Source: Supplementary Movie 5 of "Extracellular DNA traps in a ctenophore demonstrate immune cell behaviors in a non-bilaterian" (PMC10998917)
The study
The authors dissociate whole adult ctenophores (comb jellies, Mnemiopsis leidyi) into single cells, keep them in filtered seawater, expose them to microbes or chemicals, and ask whether any behave like immune cells. Oyster blood cells are used for comparison.

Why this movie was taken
It follows live isolated cells after exposure to E. coli in vitro. It is a single panel merging brightfield (grey) with fluorescence. Blue is Hoechst, a membrane-permeable dye that labels DNA in live and dead cells. Red is pHrodo-labelled E. coli. The paper describes the cell of interest as a motile, stellate cell; stellate cells bear long processes (pseudopodia). The printed scale bar is 125 µm. The printed clock runs from 000:00:00 to 004:55:00 of 005:00:00 over 60 frames; its units are not labelled, but read as hours:minutes:seconds this is one frame every 5 min for about 5 h.

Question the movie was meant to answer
How do the shape, position and DNA of an isolated ctenophore cell behave over time in the presence of bacteria?

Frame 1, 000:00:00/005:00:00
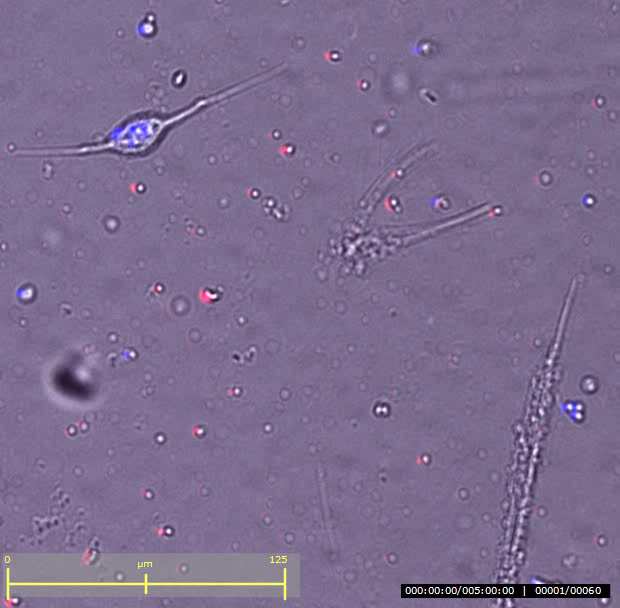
The system is a single live cell from a dissociated *Mnemiopsis*, placed among *E. coli* to see whether it behaves like an immune cell without the animal around it. In other animals, motile phagocytes explore with actin-driven pseudopodia, engulf microbes and acidify them. Some, including vertebrate neutrophils and oyster blood cells, can also release their chromatin as an extracellular trap (PMC7168307). Hoechst follows this cell's DNA, while pHrodo on the bacteria brightens with acidity, so a strong rise inside the cell would suggest uptake into an acidic compartment.

At the start the cell is intact and extended. Its spindle-shaped body, roughly 25 µm long, sends out two opposed processes that give it a span of about 130 µm, probably anchored to the substrate. Its DNA stays within the body, but Hoechst appears as several patches rather than one smooth nucleus. Clumped or lobed chromatin, overlying granules or DNA in ingested material could each explain that. pHrodo-positive particles are scattered outside, with none clearly inside the body; the fluorescence sits 2-3 µm to one side of brightfield, so contact is hard to judge. The long granular structures nearby lack an obvious Hoechst-stained nucleus and are probably tissue or cell fragments from dissociation. One frame cannot show motility.

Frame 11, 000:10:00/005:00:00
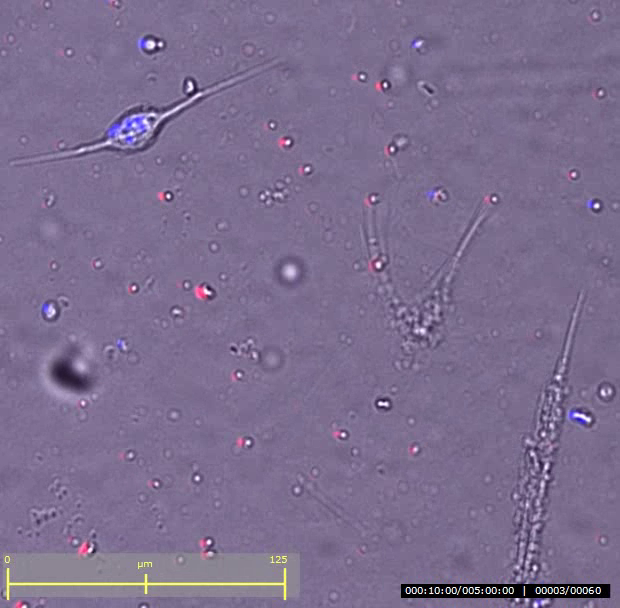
The cell stays put and keeps its two-process shape while it repositions its processes. Over 10 minutes the body shifts only about 2 µm and looks slightly rounder, but the process away from the branched fragment straightens and its tip swings sideways by roughly 10 µm relative to objects stuck to the substrate, about 7 µm of it in the first 5 minutes. That tip is therefore not firmly anchored, as the first note suggested it might be; the opposite tip moves much less. Cytoskeletal tension could straighten a process this way, but drag from moving fluid could too, so this is not yet evidence of crawling.

Hoechst remains patchy and confined to the body, so no DNA release is visible. A refractile particle without clear pHrodo signal now lies against the other process, but no pHrodo-positive particle has clearly entered the cell. Nearby, the branched fragment pivots about one arm tip, its granular base swinging nearly 50 µm. With no clear nucleus, it is probably moving passively.

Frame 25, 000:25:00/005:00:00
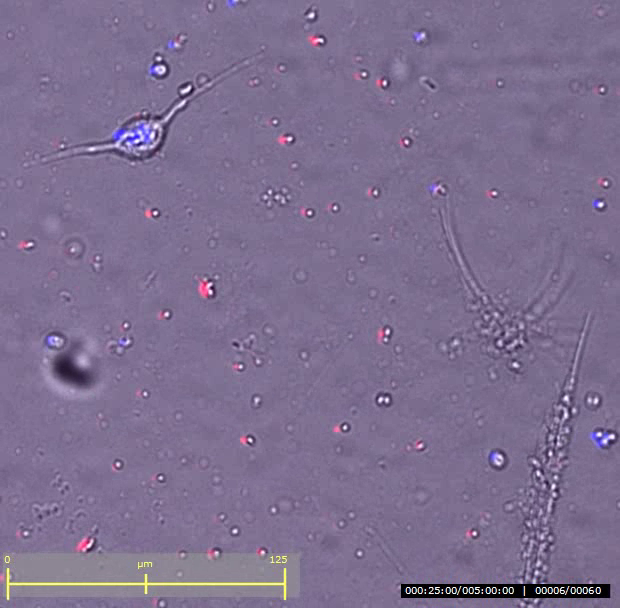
The cell now partly retracts and rounds up, its first marked shape change. Until 20 minutes it stays stretched, with a span of roughly 135 µm. Within the next 5 minutes the span falls to about 120 µm, both processes bend where they had been nearly straight, and the body becomes rounder while shifting about 3 µm. Actomyosin contraction or partial loss of adhesion at the tips could slacken the processes this way, although a tip leaving the focal plane would exaggerate the shortening. The small body shift is still not clear crawling.

A refractile particle stays on the same process, about 30 µm from the body centre, while free particles nearby move, so it is probably adhering. A second now sits beside it, but neither has been carried clearly toward the body. No pHrodo-positive particle is clearly inside, and Hoechst remains clumped within the body, so neither uptake nor DNA release accompanies the retraction. The branched fragment keeps drifting, more slowly, so fluid movement may still contribute.

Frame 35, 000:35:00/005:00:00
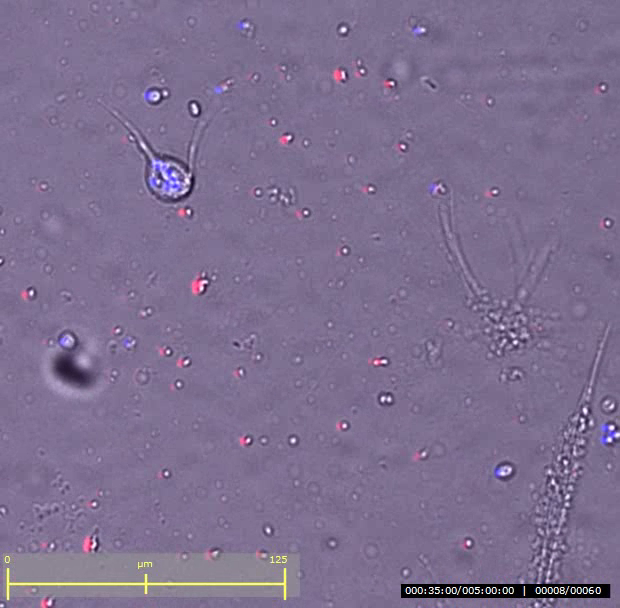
The cell now folds its processes together and its body moves, mostly in the second 5 minutes. The body travels about 23 µm, 6-7 µm by 30 minutes and 17 µm after, while rounding up. Both processes end up trailing behind it in a V, and the tips go from nearly 120 µm apart to about 50 µm. The two tips have clearly lost any firm hold. One process stays about 35-40 µm long, so it mainly swings; the other looks shorter, though its faint end may be out of focus.

Cortical contraction with weakened adhesion could explain the folding. Some fluid movement is present, because a small Hoechst-positive cell and the refractile particle shift roughly the same way. They cover only about 10-13 µm, however, a pHrodo-positive particle just ahead barely moves in the second step, and one process tip swings backward while the body advances. Flow alone therefore explains this poorly, although a body higher in the fluid could be dragged faster, so it is not proof of crawling.

Hoechst patches rearrange but stay inside the body. The pHrodo-positive particle ahead shows no clear entry. The refractile particle now sits beside the process with a small gap, which weakens the earlier reading of adhesion.

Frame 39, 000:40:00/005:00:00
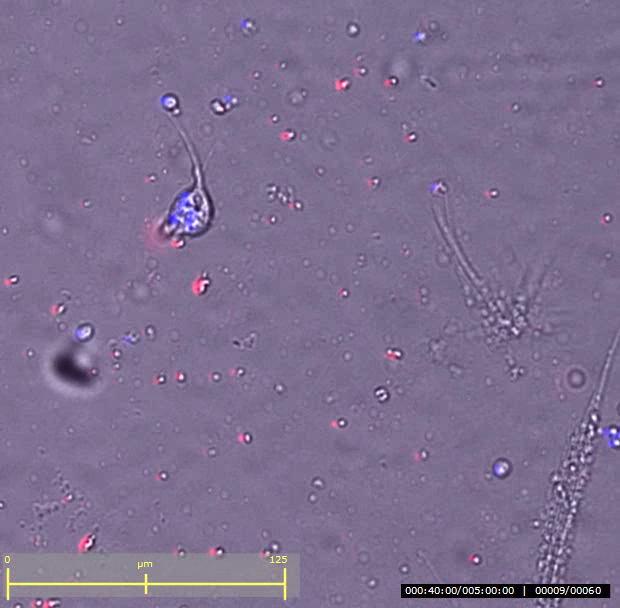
The cell changes from a V shape to a teardrop with a leading and a trailing end, and its body travels another 18 µm or so in the same general direction. One process, about 35 µm long, trails behind; only a thin, faint strand beside its base remains of the second, which may have retracted, folded alongside or left focus. Nearby particles now move in mixed directions and by less, and a bright pHrodo-positive clump ahead stays almost fixed, so uniform flow again explains this step poorly. Contraction-driven crawling becomes more plausible but is unproven.

A blunt, refractile projection appears at the front, probably a pseudopod or an attached object. Beside it, a diffuse pHrodo haze appears outside the body outline, while a compact pHrodo-positive particle touches the edge. The haze could be out-of-focus bacteria or material against the cell, so this suggests contact rather than uptake. An oval, vacuole-like structure appears near the process base, without clear pHrodo signal. Hoechst remains patchy inside, with no visible DNA release.

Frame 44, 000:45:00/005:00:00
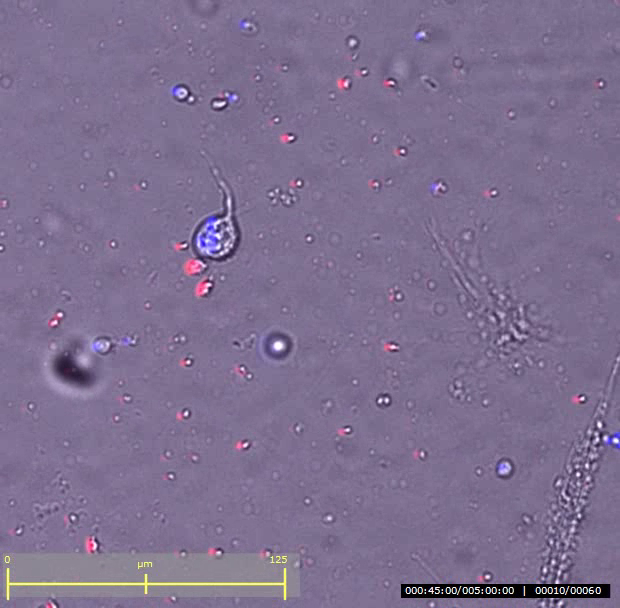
The cell keeps moving in the same direction and rounds up, carrying its tail with it. Its body travels another 17 µm or so and becomes a nearly smooth sphere about 20 µm wide. The trailing process, now wavier and roughly 30 µm long, follows by a similar distance, so its tip is not holding the cell back. Nearby particles and the bright pHrodo-positive clump ahead mostly shift much less, which favours active movement. A rounded, weakly attached cell could still drift, however, and no clear leading pseudopod is visible.

The blunt front projection is gone, and a compact pHrodo-positive clump now lies just outside the smooth edge. It may be the earlier haze brought into focus, which would make that haze clustered bacteria rather than an acidic compartment. Uptake is still not visible. The vacuole-like structure is less distinct. Hoechst stays patchy inside but occupies mainly one side, with granular cytoplasm opposite; the channel offset exaggerates this asymmetry. No DNA release is visible.

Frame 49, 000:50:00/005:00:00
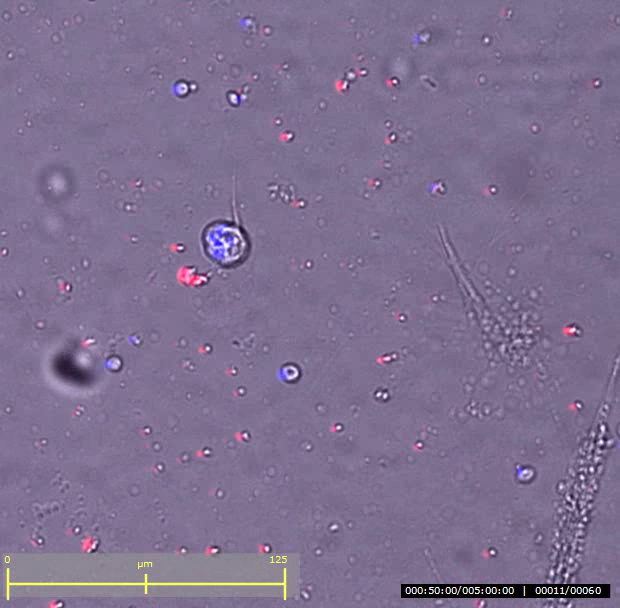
The cell stops advancing and draws in its remaining tail, becoming almost spherical. The process shortens from about 30 to 22 µm and becomes much thinner and straighter; its thick base merges into a body now about 21 µm wide. Cortical contraction pulling cytoplasm back from the process would explain this, perhaps with weaker adhesion, although a tip leaving focus could exaggerate the shortening. The body shifts only about 5 µm, sideways and slightly away from the bacterial clumps, so the earlier travel toward them was not sustained and need not have been chemotaxis.

The two pHrodo-positive clumps that lay beside the cell now sit together, apparently separated from its edge by a few micrometres. The earlier contact therefore produced neither visible uptake nor stable attachment. Hoechst patches shift inward beside a curved refractile structure, perhaps a vacuole margin or rearranged granules, but remain within the intact cell outline. Rounding has not been accompanied by visible DNA release.

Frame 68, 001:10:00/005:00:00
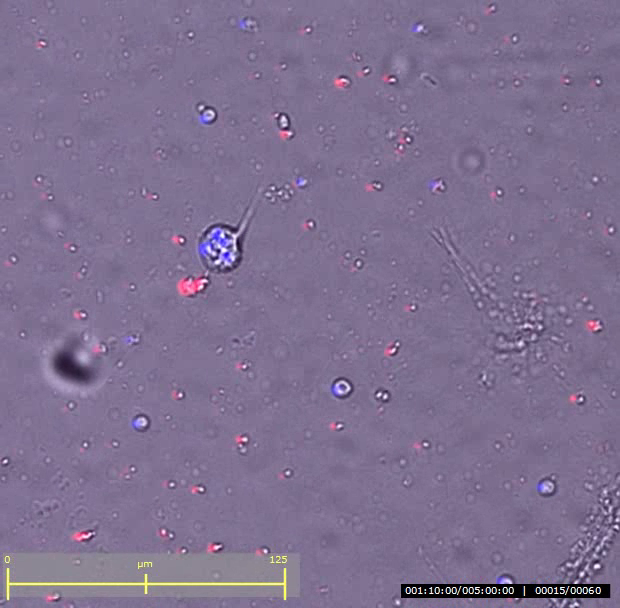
The cell has paused, neither crawling on nor completing its retraction. Its process persists at about 25 µm and is thicker than at 50 minutes, so the earlier thinning and shortening was temporary or partly a focus effect. After a 4 µm shift in the first 5 minutes, the body barely moves while the process swings steadily clockwise by nearly 30°. The Hoechst patches and granules turn the same way by about 20° between 0:55 and 1:10, so the whole cell is slowly rotating in place rather than just sweeping its process. Fluid pushing on a weakly held process could turn it, or the cell could generate the torque itself; nothing here reports which.

The first shift brings the cell back beside the pHrodo-positive clump, which stays at or near its edge while free particles come and go. Loose tethering is possible, but the clump is neither drawn in nor brighter. Hoechst patches become more separate across the body, mostly within the first 5 minutes, through moving granules, nuclear rearrangement or a focus change. They stay inside the outline, so two of the expected responses, uptake and DNA release, remain unseen.

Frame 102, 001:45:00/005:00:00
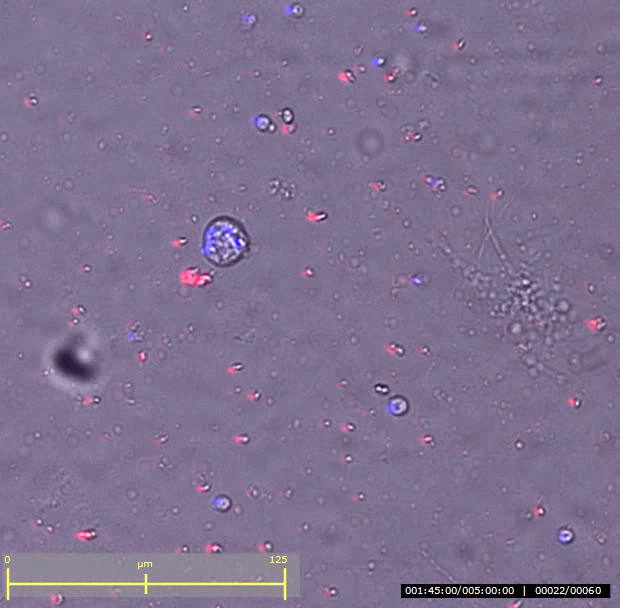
The cell completes its retraction and becomes a processless, nearly round body. Up to 1:25 the last process keeps pivoting clockwise, by another 45° or so, while thinning, fading and shortening to about 18 µm. The contents turn with it by about 35° up to 1:20, then the turning stops. By 1:30 only a faint stub of some 8 µm is left, and from 1:35 it is gone and does not return. Its cytoplasm and membrane were probably drawn into the body, whose diameter rises by only about 1 µm; a blunt corner stays in the outline. Swelling, flattening or a focus change could also widen it, and a process pointing out of focus cannot be excluded. The body stays in place, so motility has ceased for now.

Inside, the large Hoechst patches rearrange between 1:25 and 1:35 into smaller ones near the margin, amid more visible granules. Their peaks dim by roughly 10% while the total Hoechst signal is unchanged, so DNA is redistributed or refocused rather than lost. Early chromatin loosening is possible, but so is a tilt of the cell. Human neutrophils round up as their chromatin expands, before traps are released (PMC6138659); here the DNA remains inside. The pHrodo-positive clump keeps its place beside the cell without entering, so bacterial uptake does not explain the enlargement.

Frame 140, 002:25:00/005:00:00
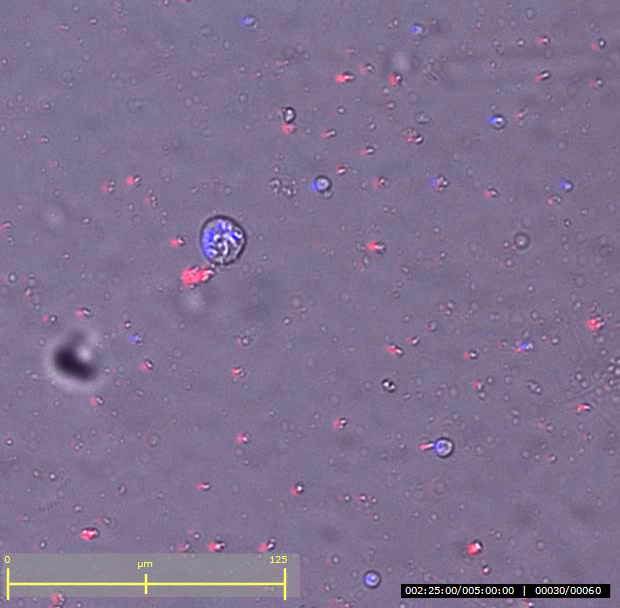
The cell holds its rounded, resting state for the whole 40 minutes. It extends no process and its body shifts only about 1-2 µm, while small Hoechst-positive cells drift up to tens of micrometres and the branched fragment floats nearly out of view. Its contents no longer spin: they shift by at most about 12° per 5 minutes, back and forth, with only a slight net turn opposite to the earlier one. Some adhesion to the substrate probably keeps the cell in place, even though it has stopped crawling.

Its diameter stays near 21-22 µm, with a blunt corner still in the outline, so the earlier enlargement has not become progressive swelling. Inside, Hoechst patches and refractile granules change shape mainly around 2:00-2:05, becoming partly elongated and curved, then keep the same arrangement. The total Hoechst signal, the area it covers and its peak brightness hardly change. Chromatin loosening, which should give a broader, more diffuse signal, is therefore not supported; a focus change or granule movement fits better. The DNA remains within a sharp outline.

The pHrodo-positive clump still sits at the cell edge without entering. Elsewhere, a small drifting round cell carries a pHrodo-positive particle from about 1:55, which shifts around its edge but stays outside: apparent attachment, not uptake.

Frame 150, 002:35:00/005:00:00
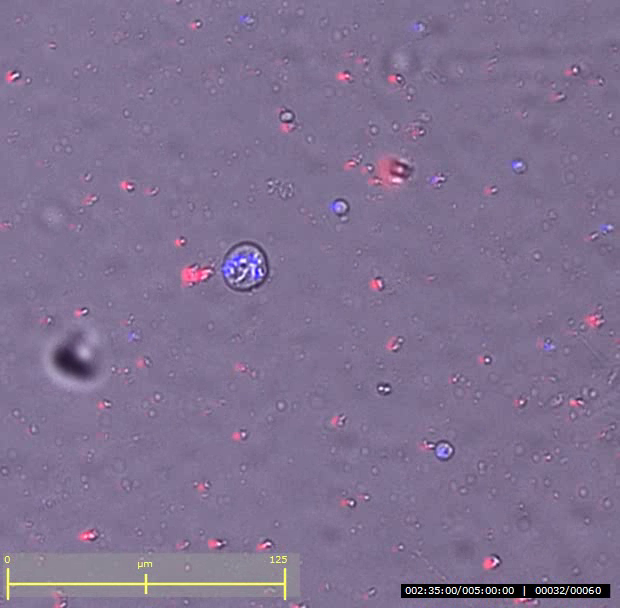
The rounded cell has lost its hold on the substrate and is probably drifting rather than crawling, and it has begun to spin. After staying put since about 0:55, some 90 minutes, its body moves about 5 µm by 2:30 and another 11 µm by 2:35, without any process or leading pseudopod. Its Hoechst patches and granules meanwhile turn clockwise together, about 20° in each 5 minutes, the same sense as while the last process was pivoting. A small Hoechst-positive cell nearby moves about 13 µm in nearly the same direction and also speeds up in the second step, as expected if fluid carries both. Fluid dragging a cell held by an off-centre tether could turn it too; active movement or torque cannot be excluded.

The pHrodo-positive clump stays fixed as the cell leaves, opening a gap of a few micrometres. The clump therefore probably sticks to the substrate, which argues against the earlier idea of a lasting tether; over an hour of close contact ended without visible uptake.

The cell stays about 21-22 µm wide with an intact outline. Its Hoechst patches leave a clearer cytoplasmic rim on one side, which the rotation carries round. No DNA is released.

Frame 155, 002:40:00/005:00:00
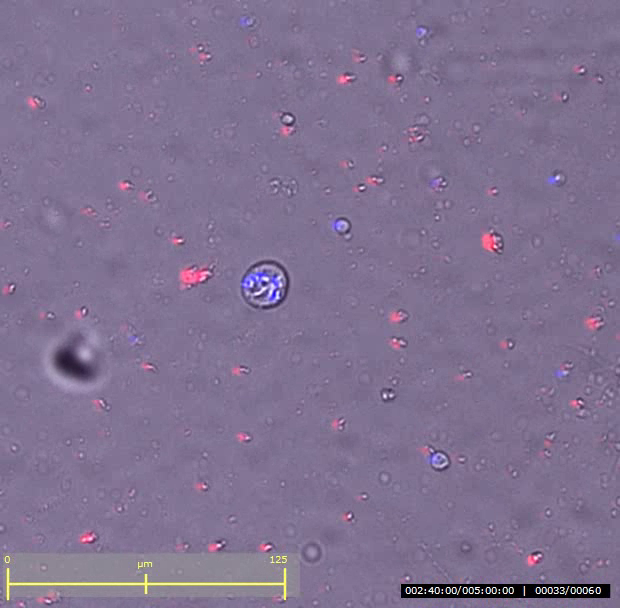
The rounded cell keeps drifting and keeps spinning. It moves about 12 µm in 5 minutes, the same pace as before, still without a process or leading pseudopod. Its Hoechst patches, dark central spot and bright granular streak turn together by another 20° or so clockwise while keeping their arrangement to each other, so the cell rotates as one body, in the plane of view, with its contents still organised. Tumbling over the substrate would instead bring different contents into focus.

Small Hoechst-positive cells nearby also move, by roughly 4 to 19 µm in directions that only partly agree, and a large floating pHrodo-positive clump, probably the same one in both frames, is carried about 55 µm in the same general direction as the cell. Uneven flow and different degrees of adhesion would explain that spread, and favour passive drift. Whether flow also supplies the twist, or the cell makes it, the movie does not report.

The outline remains sharp at about 21 µm wide, with no DNA outside it. The clump that once touched the cell stays where it was while the gap widens to about 12 µm. This supports the view that it sticks to the substrate, and the cell leaves without visibly having taken up any of it.

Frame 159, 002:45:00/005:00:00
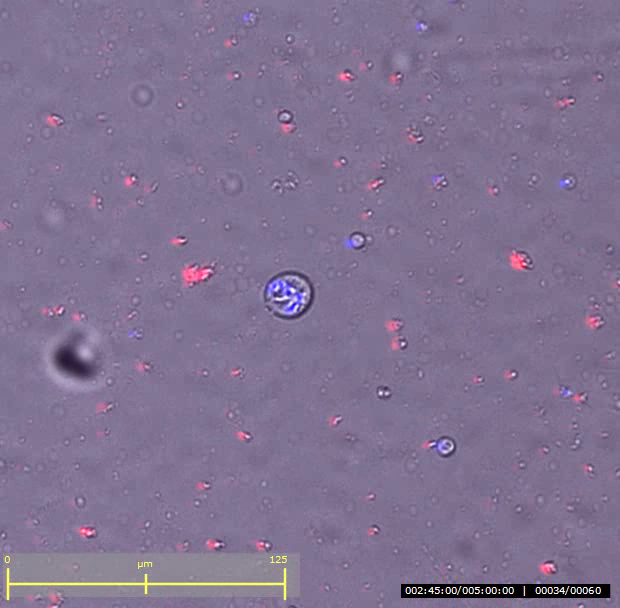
The rounded cell is still being carried, probably passively, and still spinning. It covers another 12 µm or so in 5 minutes, about the same pace as before, with no process or leading pseudopod, while its contents turn about 25° further clockwise, slightly faster than in the steps before. A free pHrodo-positive clump further along its path moves about 15 µm in a similar direction, and the nearest small Hoechst-positive cell about 10 µm. That agrees with drift, since bacteria clumped this way are unlikely to crawl. Other particles barely move, probably because they are stuck down.

The clump that once touched the cell is among these, and the gap to it is now about 23 µm. The Hoechst patches, dark spot and granular streak keep their arrangement as they turn, so the contents remain organised and rotate with the cell rather than streaming inside it. In the 20 minutes since it left its resting place, the cell has turned by roughly 85°. A small notch or particle appears at the trailing edge; it could be a small membrane irregularity or debris, but no Hoechst-positive material extends from it. Neither uptake nor DNA release is visible.

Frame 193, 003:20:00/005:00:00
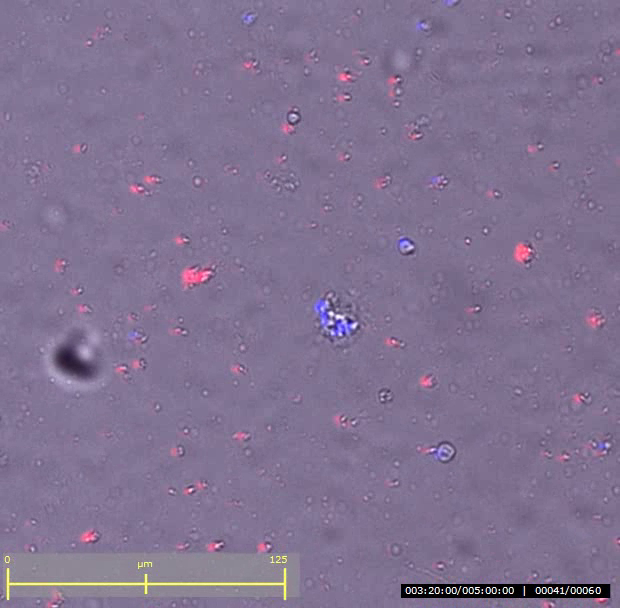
The cell spins almost in place, becomes nearly a perfect circle, and then breaks open between 3:15 and 3:20, so its DNA is no longer enclosed by an intact surface. Its drift had already stopped: after about 5 µm by 2:50 it held still for 25 minutes while its small neighbour moved some 18 µm, so something tethers it again. Its contents nevertheless keep turning clockwise, about 25° by 2:50 and a further 45° or so from 3:00 to 3:15, and probably in between, where the pattern changes too much to follow surely. The grip is therefore loose or at one point. The blunt corner disappears by 2:55, and the outline stays sharp at 3:15.

Up to then Hoechst stays in patches covering the same area, so the chromatin does not visibly swell to fill the cell, as it does in human neutrophils before they rupture (PMC6138659). Total Hoechst signal rises by roughly 15% at 3:05-3:10, from better dye access or focus.

Five minutes later only a ragged cluster of granules remains, 20-25 µm across and about 20 µm away, although the nearest neighbour moved only about 3 µm; rupture probably freed it. Hoechst-positive patches reach the exposed edge but stay clumped, without long strands. This could be the start of extracellular trap release, but lytic death from stress or illumination would look similar. Nearby small Hoechst-positive cells stay intact, which argues against general lysis. No pHrodo-positive bacteria are clearly caught in the material, so trapping is not shown.

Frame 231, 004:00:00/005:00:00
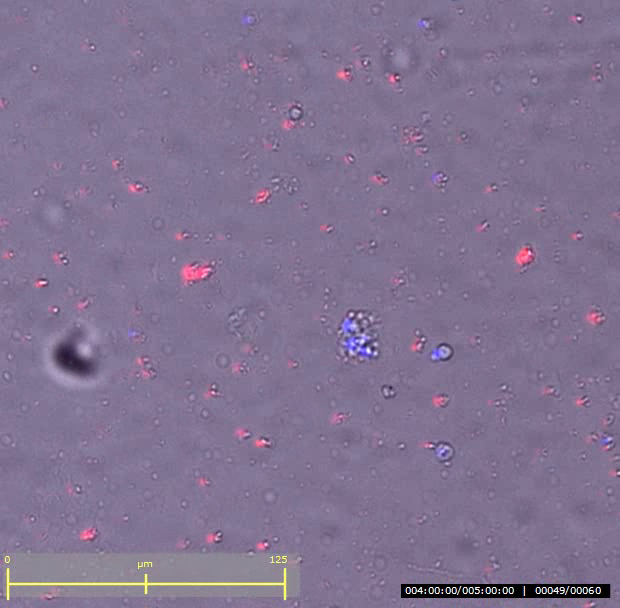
The cell's ruptured remains settle and then stay put, with their DNA exposed but compact. In the first 5 minutes the cluster shifts about 12 µm, granules loosen toward one side, and the Hoechst material separates into two clearer clumps. For the next 35 minutes neither its position nor this arrangement changes appreciably, while a small Hoechst-positive cell drifts past, about 50 µm overall. The remains are therefore probably stuck to the substrate, perhaps by exposed DNA or membrane.

The lack of recovery supports membrane rupture and death over a reversible shape change. The Hoechst signal falls to about a fifth below the intact cell's usual level by 3:30 and then holds, while the drifting neighbour shows no such drop. Some DNA or dye may therefore have escaped, although focus could contribute; no halo of it is detectable around the remains. Vertebrate neutrophil traps typically spread as decondensed strands or clouds; here the cluster reaches only about 20 by 24 µm, the Hoechst-positive area shrinks slightly, and no strands appear. That weakens the case for an expanding trap, although thin DNA could be too faint for Hoechst imaging. A pHrodo-positive particle comes within a few micrometres at 3:25, then moves away. A few faint spots at the margin are ambiguous, so bacterial capture remains unshown.

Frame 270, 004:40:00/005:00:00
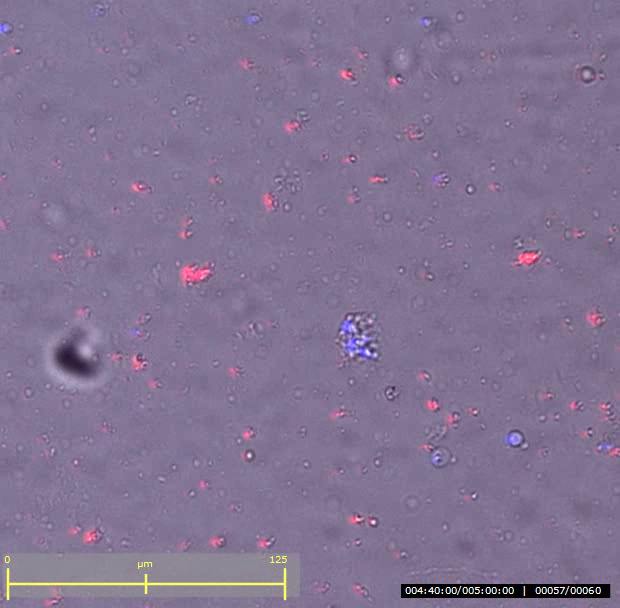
The ruptured cell stays dead and stationary, and its exposed DNA neither spreads nor visibly breaks down. At least 80 minutes after rupture, the granules and Hoechst-positive clumps still fill an area of about 19 by 23 µm. The two clumps look slightly less separate by 4:40, but small settling or focus changes could explain that. Meanwhile, a small Hoechst-positive cell drifts another 50 µm or so past them, so the remains are probably still held to the substrate.

This persistence suggests that the chromatin remains condensed or bound to cell debris. It further weakens the case for a widely expanding trap, though compact or very thin extracellular DNA could still be sticky. A pHrodo-positive particle appears beside the remains at 4:30 but is gone from that edge by 4:40, so this encounter did not lead to lasting capture. Faint pHrodo-positive spots at the margin stay ambiguous, without clear accumulation.

